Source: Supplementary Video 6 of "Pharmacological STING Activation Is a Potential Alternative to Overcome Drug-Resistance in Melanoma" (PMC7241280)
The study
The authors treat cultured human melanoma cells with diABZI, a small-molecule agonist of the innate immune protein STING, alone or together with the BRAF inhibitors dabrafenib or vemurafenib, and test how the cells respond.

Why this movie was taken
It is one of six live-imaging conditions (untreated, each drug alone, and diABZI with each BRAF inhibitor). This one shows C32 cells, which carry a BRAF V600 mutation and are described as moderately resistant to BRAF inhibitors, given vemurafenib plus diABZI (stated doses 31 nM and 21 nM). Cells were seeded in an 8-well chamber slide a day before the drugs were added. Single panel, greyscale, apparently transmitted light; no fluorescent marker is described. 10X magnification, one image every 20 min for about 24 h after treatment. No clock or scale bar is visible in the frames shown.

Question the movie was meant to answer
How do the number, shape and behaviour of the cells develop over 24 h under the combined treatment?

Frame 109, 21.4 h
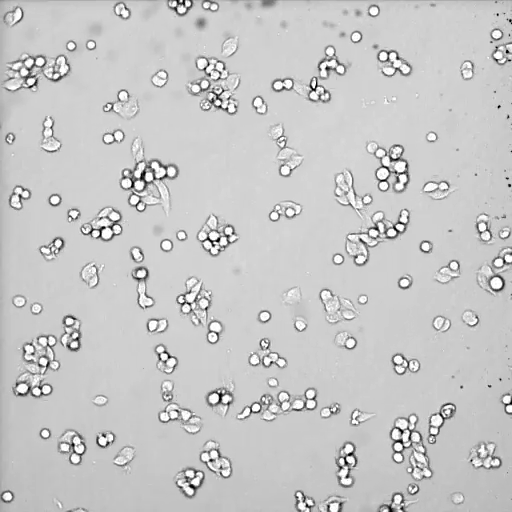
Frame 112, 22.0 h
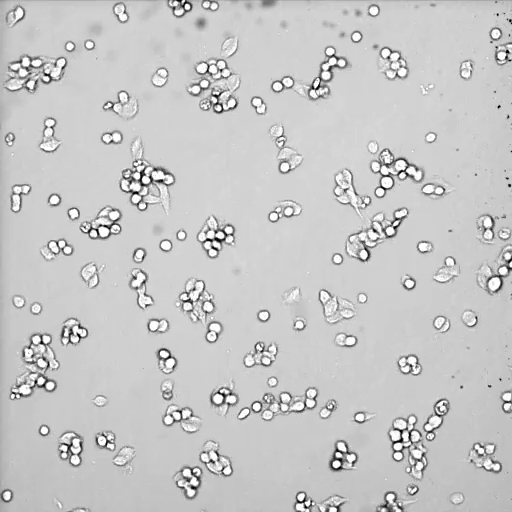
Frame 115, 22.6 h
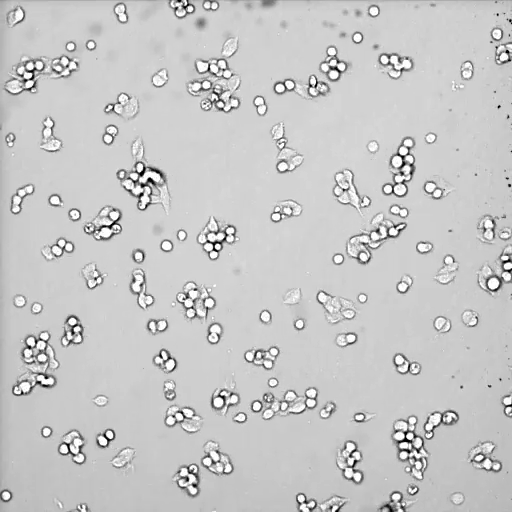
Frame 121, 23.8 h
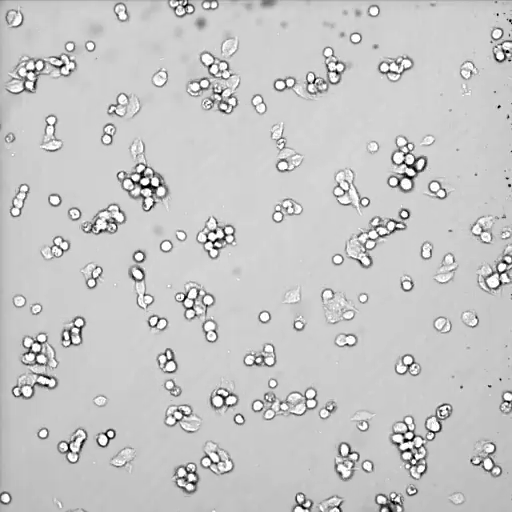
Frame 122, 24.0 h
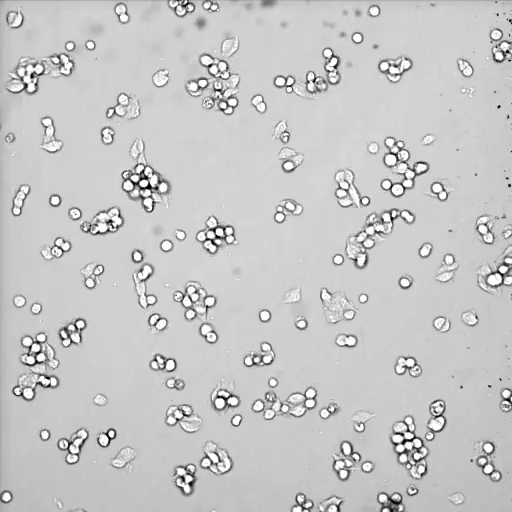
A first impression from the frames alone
Near-identical rosette blebbing with opposite outcomes. Seen: the late lone cell, round and undivided for over 10 h, becomes knobbly and then strikingly star-shaped around 21.0-21.8 h. It is smooth and near its former size by 22.0 h, with a dark internal spot from about 22.6 h. A similar rosette at the far left around 6-8 h instead collapsed to a small dark body. Established: blebbing reflects actomyosin contractility and can be reversible, and some cells recover from partial caspase activation. Inference: the late cell may have recovered from an aborted death programme, had a transient contractile burst, or failed a mitotic exit. Scoring death by shape alone would misclassify it.

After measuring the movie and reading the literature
Blebbing cell smooths, but probably does not recover
A melanoma cell that briefly turned star-shaped and became round again probably did not recover: dark flecks then appeared inside it, as in at least 13 other blebbing cells traced in this and two sister movies.

The question is whether a round melanoma cell that turned star-shaped and then smooth again had recovered, while another blebbing cell died. No dye, caspase or DNA marker exists here, so life or death cannot be tested directly.

The pixels confirm the shape change. One continuous object at about (74,213) px is rough-edged in four distinct exposures (f107-112) and smooth from f114, with little change in area. Only 72 of 122 frames are distinct. The cell was not lone for ten hours; it rested against the islet until about 19 h.

"Opposite outcomes" is not shown. The far-left cell, smaller from the start, broke into beads, but it too drew back to a smooth outline (f43) before slowly darkening. The late cell gains a dark internal spot within two distinct frames of smoothing, its core SD rising from 2-5 to about 30, and its shape changes fall to control level. Five of six undisturbed round cells stay clear; the sixth, (69,45), reaches SD 28, so unevenness alone is not specific. The film ends 1.6 h after smoothing.

What can follow is visible elsewhere. The full order, bleb burst then smooth round cell then dark flecks, is seen in 13 of 24 chosen cells: 5 of 8 in this movie, 6 of 10 in Video 3 (vemurafenib) and 2 of 6 in Video 5 (dabrafenib+diABZI). A near-copy in Video 3 blebs at f91-95, is smooth at f97-100, shows two spots at f102 and is heavily flecked to the end; another stays flecked for over 12 h. These cells were chosen mainly because they were flecked late, so this shows that smoothing commonly precedes flecking, not that every bleb burst ends so. A search for an unbiased rate failed. Against the reading, one Video 3 cell shows no clear flecks about 5 h after blebbing, and two have fleck contrast that falls and rises. Brief, reversible bulges also occur, as on the upper lone cell, whose interior stays clear.

I put about 80% on apoptosis-like death with re-rounding before secondary degeneration, 9% on a contractile burst and 6% on recovery. Cause and drug role are untested.

The paper uses the movies for counts and reports death by viability assay; Figs 4, 5 and S3 and the supplement do not describe this sequence. The sequence is known: blebbing, a re-fused post-apoptotic body, then secondary necrosis (PMC6994697). Recovery after blebbing has been described following removal of the inducer (PMC6170572).

The first reader's caution survives in reverse: a smooth outline after blebbing is not evidence of survival. A membrane-impermeant dye, a caspase reporter and filming beyond 24 h would decide.

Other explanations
1. Transient contractile burst in a living round cell, about 9%. For: bursts of this sort exist; the upper lone cell (54,200) makes small blebs (roughness 30-38 at f69, f73, f93, back to 8-11 next) with a clear core (SD no more than 12). In the automatic scan two main cells, (469,320) and (362,418), were rough for two frames and then had clear cores for several frames. Against: those show bulges or neighbour contact, not a whole-rim rosette, and no new fleck directly after.
2. Recovery from an aborted death programme (anastasis), about 6%. For: size and smooth outline regained; (413,318) in Video 3 is not clearly flecked 5 h after blebbing. Against: the star cell gains flecks, does not re-spread, and the drug stays in.
3. Failed mitotic exit, about 2%. Against: round over 10 h, no plate, furrow or size change. The dark spot could be chromatin; no DNA label to test it.
4. Cell replacement, focus change, compression or repeated frames, about 3%. Against: centroid continuity; control cells do not change in the same frames. Repeats shorten the episode to four exposures but do not create it.

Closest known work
Nearest: PMC6994697 (opened, passages): label-free time-lapse of apoptosis in prostate cell lines; rounding, loss of contact, blebbing ('dance of death'), fusion of apoptotic bodies into a post-apoptotic body, later secondary necrosis. Same: blebbing, re-coalesced body, late degeneration. Differs: cell type, drugs, quantitative phase with caspase/PI labels. Left as new: only that C32 melanoma cells under these drugs show a matching order, without labels.
PMC12697764 (opened, passages): HeLa time-lapse with annexin V/SYTOX; shrinkage, blebbing; secondary necrosis after caspase activation. Different trigger.
PMC6170572 (opened, passages): anastasis review; HeLa cells recover after blebbing, even after fragmenting, once the inducer is washed out. Here no washout is described and the cell gains flecks.
PMC12384366 (abstract only): spiny 'echinoid' shapes and blebbing in apoptotic HeLa cells.
PMC5655817 (abstract only): survival after caspase activation.

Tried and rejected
Automatic search for isolated round cells going quiet -> rough (at least 2 distinct frames) -> followed, in main, Video 3 and Video 5: 7 hits. It found the star cell but none of the other clear sequences; the other six were neighbours in contact or already flecked cells. It gives no rate.
Chosen cells not showing the whole order (11 of 24). Main: (300,82) could not be followed; (86,222) and (270,398) flecked but bleb phase hidden. Video 3: (413,318) no clear fleck; (157,285) no clear smooth stage; (408,216) and (309,406) followed about 1 h or less. Video 5: (319,171) knobbly throughout; (321,336) crescent debris; (418,314) window ended; (62,299) crop held other cells.
Core tracks that drifted: (113,53) and (413,318) in Video 3 to background, (438,410) in main unreliable; these rest on the eye. Video 5 cells were not measured.
Flecked share of isolated round cells at 24 h (SD above 18): untreated 0/2, dabrafenib 2/5, vemurafenib 29/29, diABZI 11/20, dabrafenib+diABZI 11/11, main 14/29. Too few in the untreated movie to serve as a control, exposure differs, and the main movie (the combination) is lower than vemurafenib alone; not used for any drug claim.

